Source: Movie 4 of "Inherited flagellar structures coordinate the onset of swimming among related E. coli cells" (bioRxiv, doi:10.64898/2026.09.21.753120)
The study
The authors follow single E. coli cells and their descendants over many generations in microfluidic trenches ("mother machine"), recording flagellar gene expression and the onset of swimming.

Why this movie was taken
In the ordinary device swimming cells can leave the trench. This version has traps: small side ports whose opposing flow is meant to hold swimming cells in place. Cells are E. coli MG1655 with no mutation named in the caption (taken as wild type). The same field of vertical trenches is shown in three greyscale rows: top, PrpsL-mKate2, a constitutive marker of all cells; middle, PclassIII-mVenus (flgM promoter, reports free FliA, late flagellar genes); bottom, PclassII-sCFP3A (fliA promoter, driven by FlhDC and also FliA). Rich medium is replaced by conditioned medium (filtered from a grown culture) at t = 0. The printed clock runs from -300 to 143 min, about 1 min per frame; Methods state 3 min intervals, so true timing is unsure. Scale bar 10 µm.

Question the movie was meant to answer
When, and in which cells of a trench, do the Class II and Class III reporters change, before and after the medium switch?

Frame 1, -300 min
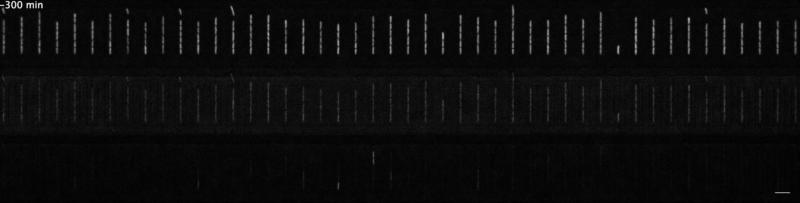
Each trench holds a lineage of rod-shaped *E. coli* growing and dividing in single file. The mother cell sits at the closed end, where the columns line up evenly, and its descendants are pushed toward the open end, where a few cells lean out. Flagella are costly, and known work shows that their genes are switched on in a cascade. FlhDC activates Class II genes, which encode the hook-basal body, FliA and its inhibitor FlgM. Once the hook is complete, FlgM is exported, and the freed FliA turns on Class III genes for filament and chemotaxis. Replacing rich medium with conditioned medium will test how this cascade responds as conditions approach those of a grown culture.

Now, 300 min before the switch, the constitutive PrpsL reporter shows nearly every trench well populated, with one holding only a short stub of cells. Most cells keep Class II off, but short stretches in a few trenches express it, some near the closed end and one brighter stretch nearer the open end. These are probably single cells or close relatives sharing inherited reporter. PclassIII is faint and similar in nearly all cells, including those without visible Class II signal, so it is probably basal expression or background rather than free FliA activity.

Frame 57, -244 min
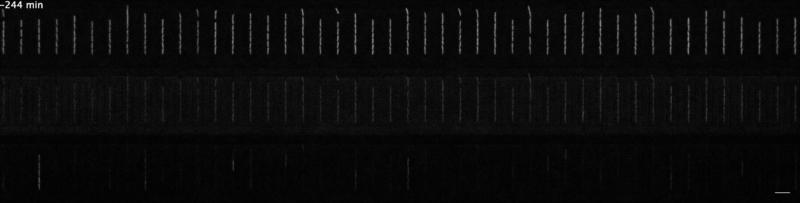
Class II genes are firing in sporadic pulses within individual lineages, even in unchanged rich medium. In one trench near mid-field, the short PclassII-positive stretch by the closed end lengthens into most of the column, then fades. Another lineage near one edge lights up from about -268 min, is brightest near -258, and is now spread along most of its trench, dimmer. This supports the inherited-reporter reading: a mother cell or near relative probably makes a burst of stable reporter, and growth and division then share it among descendants and dilute it. Elsewhere, shorter stretches come and go, some carried out of the open end.

In the mid-field lineage, PclassIII also rises weakly, to two or three times its baseline between about -297 and -275, and is then diluted and pushed out. The brighter edge pulse raises no PclassIII at all. A pulse in rich medium can therefore free a little FliA, but none has yet produced a strong late response.

The stub of cells refills its trench, doubling about every 8 frames, and intact columns stretch at a similar pace, about every 7. One minute per frame would be too fast for *E. coli*, whereas 3 min per frame gives a plausible 22 to 25 min.

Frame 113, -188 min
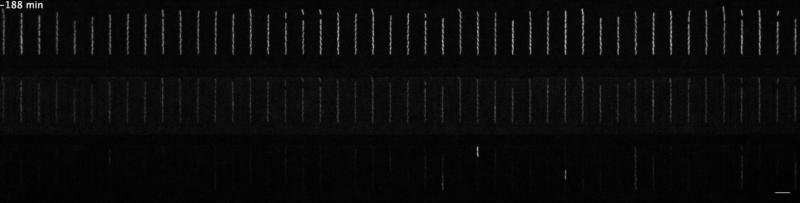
A lineage at a closed end now fires the strongest Class II burst so far, and the burst stays confined to its own trench. PclassII lights a short stretch there, probably the mother cell and close kin, at about -225 min. It lengthens and brightens until nearly the whole column is strongly positive at -207, so synthesis must outpace dilution at first. Signal then falls first near the closed end while the bright cells are pushed out of the open end by about -198. The promoter has probably shut down, leaving growth to dilute a stable reporter. PclassIII shows no matching rise, so FlgM probably still holds FliA inactive there.

From about -200, the physiology of the whole field shifts. Columns elongate more slowly, doubling about every 9 to 10 frames instead of 7, and the basal PclassIII signal begins to climb in nearly all cells at -199, levelling off by about -190, while PrpsL rises by about a fifth. Slower dilution of stable reporters probably explains much of this. At 3 min per frame, -200 is 300 min after the start, so conditioned medium has probably reached the cells about now, whatever the printed clock says.

Two other trenches have just gained short bright PclassII stretches away from the closed end, so non-mother cells probably fire too.

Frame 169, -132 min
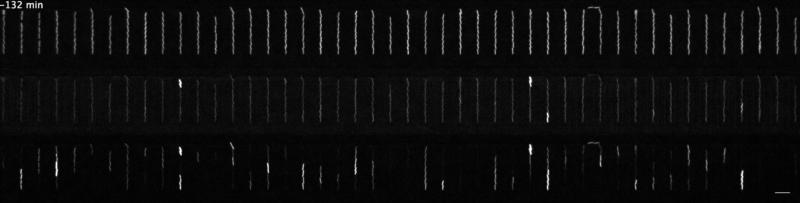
Late flagellar genes now come on strongly for the first time, in a few cells among a much wider wave of Class II firing. Class II reporter marked just one trench in 46 at -179 min, about 12 at -160, and just over half by now. Most lineages fire for the first time between about -175 and -140, so a shared cue raises the chance of firing while lineages still differ in timing and strength. The wave follows the field-wide slowing of growth at -200, so it is probably the response to conditioned medium: at 3 min per frame, it begins roughly 70 min after that slowing. Relief of a nutrient-dependent brake on FlhDC is one possible route, but nothing here reports FlhDC.

In one trench, PclassII starts in mid-column cells at about -149, and PclassIII follows at -143 in only part of the positive stretch, then intensifies as the cells are pushed to the open end. A second trench repeats this at -141. Those cells have probably finished hooks and exported FlgM, freeing FliA, 6 to 8 frames after Class II began. At a closed end beside the first, PclassIII is already rising at -152, slightly before Class II becomes strong, fitting FliA's known feedback on its own promoter. Most Class II-positive cells remain at the PclassIII baseline, so early-gene activity alone does not suffice.

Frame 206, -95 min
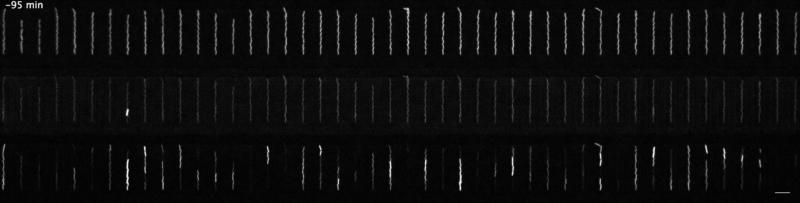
Class II firing has settled into frequent but unsynchronised pulses, with reporter in about 30 of 46 trenches at any moment, while late expression stays rare. PclassII brightens and fades in different lineages at different times, so the shared cue probably makes pulses more likely rather than setting their timing.

PclassIII appears in only a few trenches at once. In one lineage near the edge, it intensifies by -126 in cells at the open-end side of a strong Class II stretch. Those cells reach the open end by -120 and vanish in a single frame at -119, taking about 8 µm of the column with them. Their kin nearer the closed end stay at the PclassIII baseline while their Class II reporter fades. A few trenches away, a Class III-positive stretch appears at -120 near the open end and is gone by -113. A longer one in mid-field lasts from -119 to -103, and another is lost abruptly at -95 with the end of its column.

Growth carries these cells to the mouth, but steps of 6 to 8 µm in one frame are more than growth gives, so swimming or flow probably finished the job.

By -95, a new short stretch near another closed end is strongly PclassIII-positive within a bright Class II column, so probably only a subset there has freed enough FliA.

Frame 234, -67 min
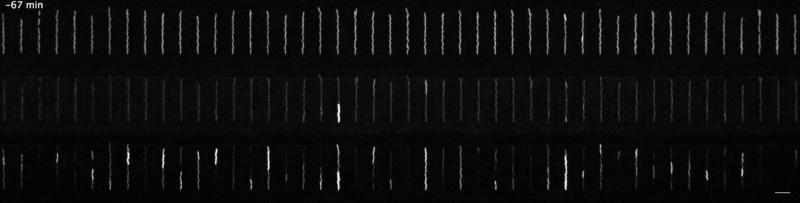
Class III firing now follows Class II firing after a delay, and only in some lineages. In one trench, PclassII has been building near the closed end since about -100. PclassIII switches on there at -80, is strong by -76 in the end cells, probably including the mother, and spreads over more of the closed-end half of the column by -67. The lag of about 20 frames, perhaps an hour at 3 min per frame, is long enough for hooks to accumulate and FlgM to be exported. PrpsL does not rise with it, which argues for promoter activation. A few trenches away, PclassIII rises at -86 in cells a little way out from the closed end while PclassII is renewed behind them, so relatives in one column probably occupy different cascade stages.

Between them, a lineage with strong PclassII at -90 fades without leaving the PclassIII baseline, so its pulse probably freed too little FliA.

The Class III stretch seen at -95 lengthens as growth pushes it to the open end by -76, and the last of it is gone by -68. This gradual passage fits displacement by growth. Late in the interval, PclassIII also comes on at another closed end, again inside a bright Class II stretch.

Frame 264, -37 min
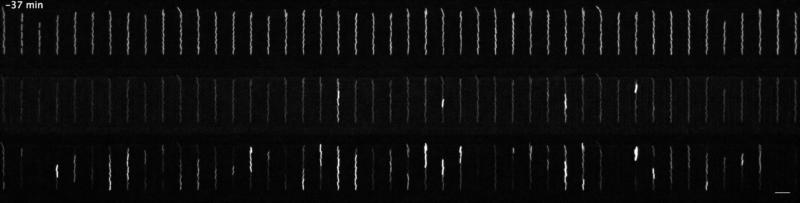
Class III firing is also a pulse, and its end can now be seen in cells that stay put. In the mid-field lineage that turned on at the closed end, the PclassIII-positive stretch lengthens until it fills nearly the whole column by about -54. Its outer part then drops away within two or three frames from -53, shortening the column, which is too sudden for growth and leaves swimming or flow as explanations. The remaining positive cells refill the trench by -47, so cells with active late genes keep dividing. PclassIII then dims along the column by -37, including where the mother sits, which displacement cannot explain. FliA activity has probably dropped, leaving growth to dilute stable mVenus, although display saturation may hide when the drop began. PclassII remains strong there, so early-gene expression may outlast or restart after the late pulse.

A second closed-end lineage stays strongly PclassIII-positive through most of the interval, its labelled stretch lengthening outward. Late expression also starts away from the closed end: in two other trenches, short PclassII stretches appear around -52 to -47, and PclassIII follows at -44 to -41. Another lineage shows just a weak PclassIII rise that soon fades, so the late response is not strictly all-or-none.

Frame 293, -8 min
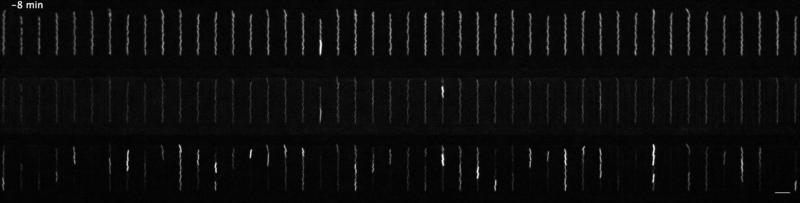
Late expression nearly lapses and then restarts in one lineage, while Class II keeps pulsing. In the mid-field column that fired earlier, PclassIII is lost first toward the closed end, lasts only near the open end at -32, and is nearly at baseline by -27. PclassII fades later, so early expression probably outlasted the late pulse. The other Class III-positive stretches move to open ends and disappear, leaving almost none at -18.

One of those lineages then renews PclassII nearer the closed end at about -20, and a short stretch turns strongly PclassIII-positive from -12. Its relatives can thus repeat the cascade soon after the first pulse. Another lineage keeps PclassII strong throughout without PclassIII, so even sustained early expression is not sufficient.

At one closed end, PrpsL rises sharply from about -22, with a modest PclassIII rise but little PclassII. The bright stretch nearly doubles in length by -8 without visible division gaps, so it is probably one filamentous cell still growing, though more slowly than its neighbours. Slower dilution and spectral spillover probably explain the reporter pattern better than flagellar activation.

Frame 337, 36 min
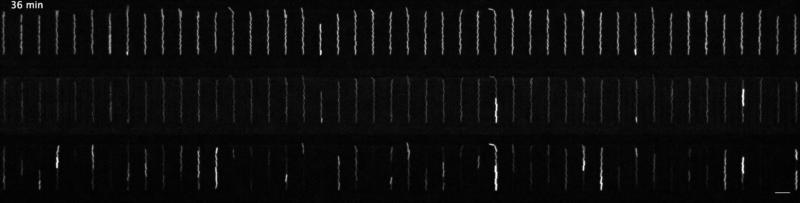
Nothing changes across the field at the printed zero. Class II keeps pulsing out of step in about as many lineages as before, Class III restarts in only a few, and columns still double about every 10 frames. The field-wide changes came near -200 instead, when growth slowed and basal signals rose, so conditioned medium has probably been present since then and this interval shows cells already settled in it.

In the edge lineage, PclassII begins at the closed end around -8 and PclassIII comes on at 9 in its open-end part. At 16 the whole Class III-positive stretch is lost in a single frame, with about 16 µm of column. Growth cannot do that, so those cells probably swam out or were pulled out by flow; the cells left behind refill the trench within about ten frames. In a mid-field lineage, Class II is strong by 7, PclassIII appears at the closed end at 23, and it extends toward the open end by 36. In another, PclassIII follows Class II by about 5 frames, fitting FliA feedback. A neighbouring lineage fills with PclassII by 21, then fades at the Class III baseline.

The PrpsL-bright cell grows into a smooth filament that fills its trench by about 15 and bends out of the mouth. It divides near its base around 24, and most is gone by 36. It therefore grew but failed to divide for several generations, without strong Class II.

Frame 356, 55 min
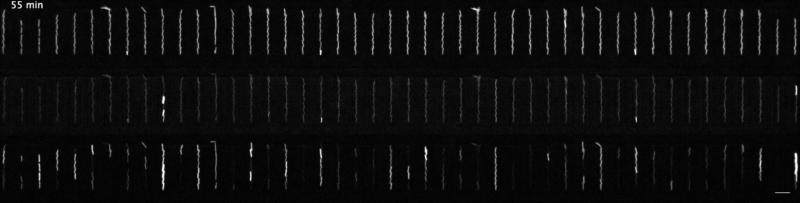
By the printed 55 min, single lineages still start and end flagellar pulses on their own schedules, with no field-wide late-gene response. In a lineage on the side opposite the edge lineage, PclassII appears at the closed end around 40 and strengthens. PclassIII follows there at 50 and by 55 marks two stretches, so relatives probably free FliA unevenly. The edge lineage strengthens PclassII again, and PclassIII comes on at 53 only at the open-end side of its bright stretch. The next lineage but one builds PclassII from near its closed end but stays at the Class III baseline, while the trench between them shows neither.

Late pulses also end. The mid-field lineage loses PclassIII first at its closed end, by 49, while the labelled descendants pass outward and are gone by 55. New cells there probably inherit little FliA activity, although PclassII persists. Another Class III-positive stretch, near the edge, leaves in two sudden steps, at 42 and 49, each removing several micrometres of column. Growth brings such cells to the mouth, but their final departure is too abrupt for growth alone, so swimming or flow probably contributes.

Three closed-end cells keep high PrpsL and modest PclassIII without matching PclassII and barely lengthen, again probably slow dilution or spillover.

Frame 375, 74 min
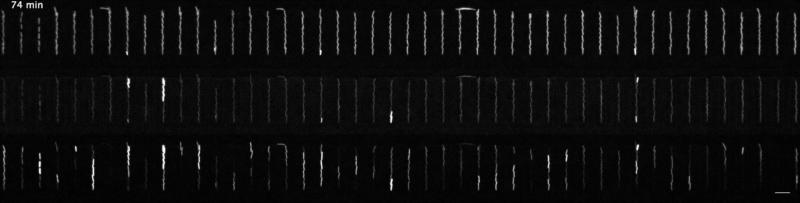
At the printed 74 min, cells still grow and fire flagellar pulses lineage by lineage. In the column next but two from the most active lineage, one smooth cell without visible division gaps lengthens from about 45, bends out of the mouth and is gone between 65 and 66. It was probably a filament carrying only fading PclassII and no Class III rise, so flow probably dragged it out. The stub left behind doubles in about 9 to 10 frames, slower than the stub that refilled at the start, in keeping with slower growth since about -200.

In the most active lineage, separate PclassIII stretches brighten into one long stretch by 61. Its outermost part, about 8 to 10 µm, is lost in one frame at 62, and the rest shifts toward the open end. The edge lineage likewise loses its Class III-positive outer cells in sudden steps at 58 and 63. These abrupt losses fit swimming away better than displacement by growth, though a pull from the flow is not excluded. Newer closed-end cells in the active lineage are dimmer in both reporters by 74, so the cascade has probably shut down there.

Two trenches away, PclassII strengthens from 58, and PclassIII follows strongly at 70, only toward the open end. A mid-field closed end turns PclassIII on at 70, after a longer weak Class II phase. Another closed end builds strong PclassII without PclassIII, though a delayed response remains possible.

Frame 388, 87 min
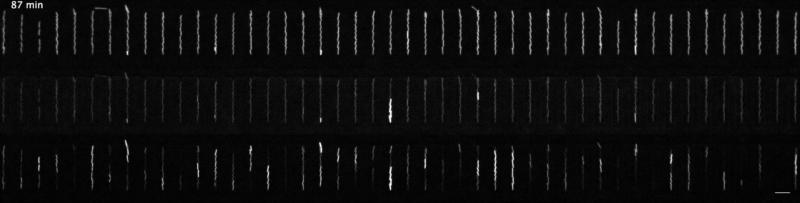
Class III expression falls to a few lineages by 87 min as its carriers leave, while Class II keeps starting in others. In the most active lineage, most of the long PclassIII-positive stretch disappears between 76 and 78, and PrpsL shows the open-end part of the column going with it. This is faster than stepwise growth displacement, so swimming, flow or both could have removed the cells. The remaining positive cell then moves outward gradually and is gone by 87. In a sparse trench near one edge, a PclassIII-positive stretch appears at 76 and is lost by 78 as its column shrinks to a stub, another possible swimming escape.

The mid-field closed-end lineage retains both reporters, and its PclassIII stretch roughly doubles in length, probably by continued growth and synthesis. Farther along, PclassII strengthens first and PclassIII follows from 83, only on the open-end side. Two neighbours build comparable PclassII without PclassIII. The refilled column now gains PclassII, so its survivors kept dividing and can enter the cascade.

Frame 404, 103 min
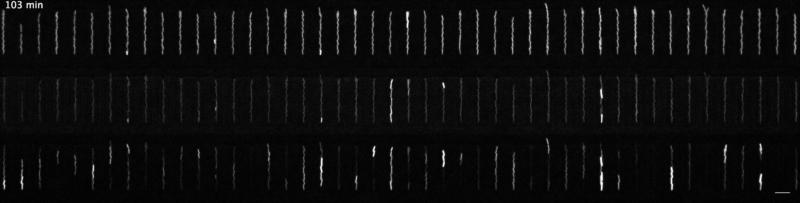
At 103 min on the printed clock, flagellar pulses still begin and end lineage by lineage, with no field-wide late-gene response. In the mid-field closed-end lineage, the PclassIII-positive stretch lengthens until it fills the column by about 98, then both reporters dim along it by 103, probably because the promoters weaken while growth dilutes stable reporter. The earlier open-end PclassIII stretch moves outward gradually and is gone by 98, fitting displacement. Its two strongly PclassII-positive neighbours fade or pass outward without Class III, so the delayed response left open earlier did not appear before most labelled cells left.

Two other lineages now fire late genes. In one, PclassII strengthens at the closed end by 95, and PclassIII rises at 100 and is strong in two separate stretches by 103. PrpsL was already high there, so growth may differ, but this abrupt rise indicates FliA activity. In the other, PclassII brightens mid-column from 95, and PclassIII turns strong by 103 only at its open-end side, so relatives again probably free FliA unevenly.

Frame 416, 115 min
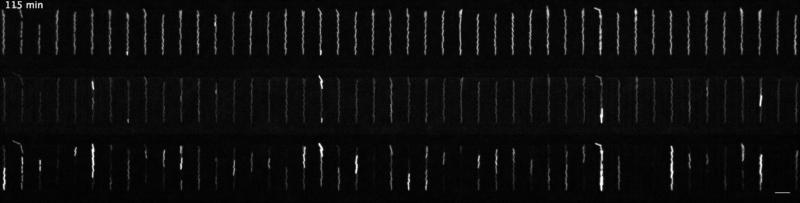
Late expression starts in three more lineages as older pulses dilute or leave, still without a field-wide response. In one mid-field lineage whose PclassII was strong by 103, PclassIII rises at 107 only in cells nearer the open end. It intensifies by 109 and reaches the mouth by 115. The short, PrpsL-bright cell at its closed end barely lengthens and keeps a steady, modest PclassIII signal, supporting near-arrested growth there rather than FliA activation. Toward either edge, two other lineages strengthen PclassII first, and PclassIII follows from 107.

The lineage filled with PclassIII at 98 fades to near baseline while its column persists, again fitting promoter shutdown and dilution. In the brightest lineage, the outer PclassIII stretch reaches the open end and is gone by 111, but the closed-end stretch and PclassII persist.

Other lineages keep strong PclassII at the Class III baseline. In one, the labelled stretch roughly doubles in length, and columns across the field still double about every 10 frames, so conditioned medium slows growth without halting it.

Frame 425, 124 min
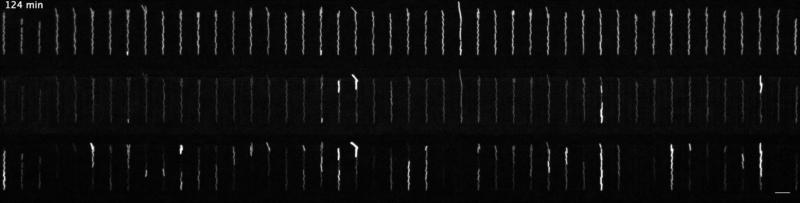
Two neighbouring lineages now free FliA almost together, though from different histories. In the one next to the lineage whose outer PclassIII-positive cells left by 118, PclassII has been building in a short stretch since about 108 and is bright by 118. PclassIII rises in the same cells from 120 and is strong by 122, a lag of about 12 frames, typical of this movie. The next lineage was already PclassII-positive by about 97 and strongly so at 115, yet PclassIII rises only around 119, at the closed-end side of that stretch. The delay thus differs nearly twofold between neighbours, so earlier late firing at open-end sides probably does not reflect a rule of position. PclassIII there more than doubles in length by 123, faster than growth alone, so more relatives probably switch on. By 124 they lean from the mouth, which does not itself show swimming.

The brightest lineage extends PclassIII from the closed end to mid-column while its PclassII persists. Elsewhere, a PclassIII-positive stretch shifts gradually to the open end. Several strongly PclassII-positive lineages still show no late response, so firing remains unsynchronised.

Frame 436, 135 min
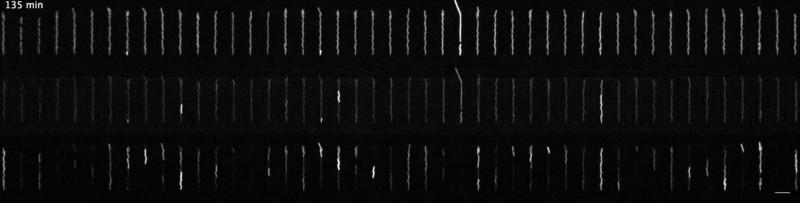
Late expression passes from departing relatives to cells deeper in the same lineage, while other pulses start and end without synchrony. In the two neighbours that fired together at 124, the PclassIII-positive cells shift to the mouth and are gone by 128 and 131; growth and flow can explain this, so it does not establish swimming. Behind them, the first lineage already carries a separate PclassII-positive stretch. PclassIII emerges there at 131 and is strong by 135, in its closed-end half, again arguing against a positional rule. Its neighbour stays at the late baseline.

Toward one edge, PclassII builds at a closed end and PclassIII follows at 133 to 135, in the open-end part. The brightest lineage's PclassIII spreads along the column but dims, probably by dilution after synthesis slows.

A long, smooth PrpsL-bright cell without PclassII now protrudes far from a mid-field mouth, probably a filament that failed to divide. The gap behind it stays in place from about 126, so the cells at its closed end have stopped elongating and growth in this trench has probably stalled; its modest PclassIII signal is probably spillover or slow dilution of basal reporter.

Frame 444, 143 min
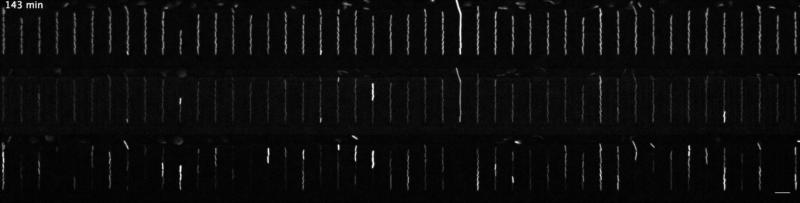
Late expression keeps passing between individual lineages, and by the printed 143 min Class III firing is still unsynchronised. In one lineage whose short stretch was strongly PclassII-positive at 135, PclassIII appears at 138, intensifies and lengthens with PclassII by 142. At a closed end toward one edge, strong PclassII is likewise followed by PclassIII from 138. Both probably mark hooks finished and FliA freed. The trench beside the first strengthens PclassII mid-column but stays at the late baseline.

Two trenches from the first, the PclassIII-positive stretch is pushed steadily to the mouth, then is almost gone between 142 and 143. Another Class III-positive lineage abruptly loses its outer cells. At that moment, scattered cells appear outside many mouths, several carrying PclassII and few clearly PclassIII. A change in flow therefore fits better than coordinated swimming, although individual swimmers cannot be excluded. The PrpsL-bright filament persists without PclassII, and the gap behind it has still not moved by 142, so its trench remains stalled.

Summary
Each trench holds an *E. coli* lineage whose growth pushes descendants toward the open end. FlhDC is known to activate Class II genes; hook completion then exports FlgM, freeing FliA to activate Class III genes. From -300 min, PclassII fired in sporadic, lineage-confined pulses in about 1 of 46 trenches at a time, with at most a weak PclassIII rise. Near -200 the whole field changed: doubling slowed from about 7 to 10 frames, and PrpsL and basal PclassIII rose. Class II then spread, to about 12 trenches at -160 and 24 at -132, and to about 30 thereafter. The first strong PclassIII rises came at -152 to -141. From then on Class II pulsed without synchrony, and strong Class III marked only 2 or 3 trenches at once, typically 10 to 20 frames (median 13) after Class II began in that lineage. Pulses ended by dimming in retained columns (-47 to -37; 98 to 115), probably through promoter shutdown and dilution, or as carriers left the trench.

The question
The movie answers this largely, but its clock needs care. Nothing changes at the printed zero: growth and the number of Class II-positive trenches are the same on both sides. The shift near -200 is 300 min after the start if frames are 3 min apart, the step printed in other movies of the study, one of which also shows PrpsL rising and growth slowing near its own zero. The medium therefore probably reached these cells near -200. On that reading, Class II begins to rise about 70 min after the switch and strong Class III about 150 min after it. Class II pulses begin near closed ends or mid-column; Class III comes on in only part of most Class II stretches, at either side (-95, 124, 135). The response is a lasting rise in pulse frequency, not synchronised firing. Resolution and stable reporters blur single-cell onset and shutdown.

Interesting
1. Slower growth and the Class II wave start together at -200, far from the printed zero. I am fairly sure the medium changed then. Test: check acquisition timestamps and valve logs, and run never-switched controls. Pulses before -200 agree with published work, where MG1655 Class II and III promoters pulse in constant medium (PMC13716390).

2. Many strong Class II pulses never yield Class III, and relatives in one column differ. Unequal inheritance of hooks, FliA or FlgM may set a threshold. I am confident of the pattern, not the mechanism. Test: label hooks, track sisters, and compare *flgM* deletion and hook mutants.

3. Class III-positive cells often leave abruptly. Columns with such cells at the mouth lost 6 µm or more in one frame about six times as often as other columns (11 of 278 frames against 89 of 13,544), as at -119, 16, 62 and 77. This fits swimming, as reported for motile cells in similar channels (PMC13716390), but no swimming path is seen, and the last-frame loss looks like flow. Test: a non-motile strain with the same reporters.

4. A few cells become PrpsL-bright without matching Class II. Some barely lengthen at closed ends; others form smooth filaments (from -22 and from about 115), and a dimmer filament leaves its trench at 66. I am fairly sure these are division failures or stalled cells. Test: image DNA and FtsZ, and use single-colour strains to exclude spillover.

